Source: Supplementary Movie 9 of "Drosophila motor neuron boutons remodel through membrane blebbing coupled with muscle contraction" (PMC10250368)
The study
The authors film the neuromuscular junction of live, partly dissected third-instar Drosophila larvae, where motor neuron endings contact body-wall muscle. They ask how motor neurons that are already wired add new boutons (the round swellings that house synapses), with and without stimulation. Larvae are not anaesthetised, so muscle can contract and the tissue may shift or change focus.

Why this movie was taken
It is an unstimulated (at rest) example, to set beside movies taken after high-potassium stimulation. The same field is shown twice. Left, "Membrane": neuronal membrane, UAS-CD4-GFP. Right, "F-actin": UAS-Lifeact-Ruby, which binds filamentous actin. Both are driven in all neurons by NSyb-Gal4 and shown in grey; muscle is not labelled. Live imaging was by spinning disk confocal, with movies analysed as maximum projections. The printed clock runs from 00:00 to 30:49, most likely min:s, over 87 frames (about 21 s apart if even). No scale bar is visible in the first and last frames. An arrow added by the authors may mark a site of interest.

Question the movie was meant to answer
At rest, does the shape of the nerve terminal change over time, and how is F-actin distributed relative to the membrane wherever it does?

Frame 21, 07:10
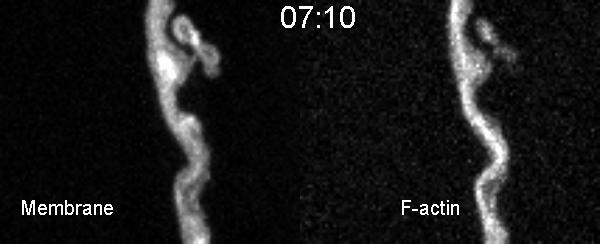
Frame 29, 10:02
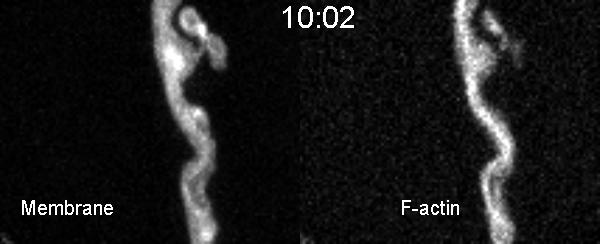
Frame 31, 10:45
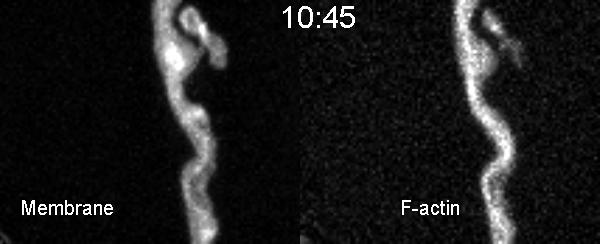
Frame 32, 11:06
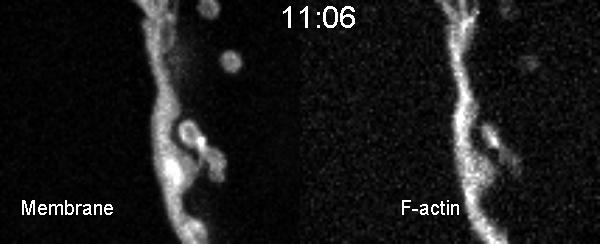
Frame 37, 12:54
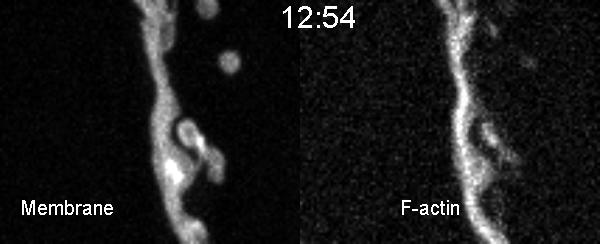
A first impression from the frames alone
The bud refills with weak actin and persists for over 20 minutes without retracting or forming its own neck. Seen: Lifeact in the bud rises after about 07:10 and reaches near its end by 17-20 min. The bud meanwhile broadens and keeps its length to 30:49. Known: actin returning to a classic bleb usually precedes retraction within minutes. Inference: here refilling may stabilise the bud, so it could be an intermediate between bleb and bouton. Unbound reporter diffusing in could give part of the rise.

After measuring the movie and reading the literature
New nerve bud fills with actin, then stays
In one filmed event, a small bulge that grows from an unstimulated fly nerve ending first stretches out with little actin signal, gains a weak one a few minutes later, and is still there when the recording ends, much as the authors' own figures already show.

What cannot be tested comes first. This movie has no volume marker, no bleaching of the bud, no maturation stain and nothing after 30:49, so whether actin stabilises the bud, and whether it is an intermediate between bleb and bouton, remain open. Everything below concerns 1 bud; 0 of 5 other movies repeat it clearly.

The observation holds in the pixels. I registered the channels separately because they are displaced during early movement, and masked the arrows. The bud reaches its length by about 7 min, keeps it to the end, goes on widening and never makes a neck. Bud membrane reaches half its final level at 2.2-2.5 min, Lifeact at 5.4-8.2 min. The refill is partial, 0.6-0.7 of the outer bouton's level. Its early part is secure. Its slow later part is not: relative to the parent bouton there is no trend from frame 21, the raw signal has none after frame 44, and actin registration worsens late.

An actin-poor protrusion that gains weak actin and does not retract fits a stabilised bleb. Probe diffusion is an unlikely cause of a lag of minutes, since Lifeact recovers from bleaching within tens of seconds in boutons. But the outer bouton loses about 30% of its Lifeact and the combined sum is similar at start and end, so spreading of existing actin into a thickening bud is nearly as good an account. The sum dips to about 20k between, which argues against simple conservation.

Other movies do not strengthen the case. Movie 6: the bud persists without a steady actin rise. Movie 7: no visible refill by 10 min. Movies 11 and 12: actin rises as boutons shrink. Movie 10 ends too early.

The paper features this event. Fig. 2f, by shape the same bud, shows it at 30:40 and calls it formation and stabilization; Fig. 2g is described as analogous to boutons where actin accumulates once size stabilises. Supplementary Fig. 6c shows border actin low to 21:13, rising only slightly, which tempers the word 'refill'. The text classes it as formation without retraction. Supplementary Figs 7 and 9 were not viewed, as the call limit was reached.

What is left as new beside PMC10250368 is a lag in minutes and a loss of Lifeact from one outer bouton. Interest is low.

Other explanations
1. Redistribution and volume filling (about 0.35): existing actin or probe spreads from the outer bouton as the bud thickens. For: outer bouton Lifeact drops about 30%; summed Lifeact is similar at start and end (28.6k, 29.1k) while summed membrane rises about 24%; the bud widens during refill. Against: the sum dips to about 20k at frames 17-20, so it is not conserved throughout; parent Lifeact drifts upward, so totals are insecure. Not separable from the first reading without a volume marker.

2. Focus, registration or display artefact for the whole effect (about 0.1): contributes to the dip at frames 32-37, the late plateau and possibly the slow later rise. Against: the early lag survives three ROIs and two registrations, with bud membrane almost steady.

3. Slow retraction cut off by the end of filming (about 0.05): no shortening by 30:49, but Movies 11 and 12 show shrinkage over 30-60 min, so later retraction is not excluded.

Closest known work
Nearest, opened: PMC10250368 (source): same event, same reading of bleb stabilisation. What is left as new is only the measured lag and the outer-bouton Lifeact loss in 1 event. PMC6709223 (opened by keyword): rapid budding of new boutons, with SSR sometimes present after a further 3 h; passages read do not follow actin refill. PMC6391022 (opened by keyword): germ-cell blebs grow by redistribution of material at constant cell volume; resembles the redistribution rival, in another cell type. PMC4632591 and PMC7817837 (abstracts only, not opened): cortex reassembly in retracting blebs; here no retraction is seen.

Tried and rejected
One registration for both channels: rejected, channels displaced by up to 12 px early. Kymograph without arrow masking: contaminated in frames 4-16, then masked. Strict conservation of Lifeact: rejected, sum dips to about 20k. Steady rise through frames 21-87: rejected, no significant trend after frame 44, and none from frame 21 relative to the parent bouton. Movie 6 as a positive repeat: rejected, no consistent trend.

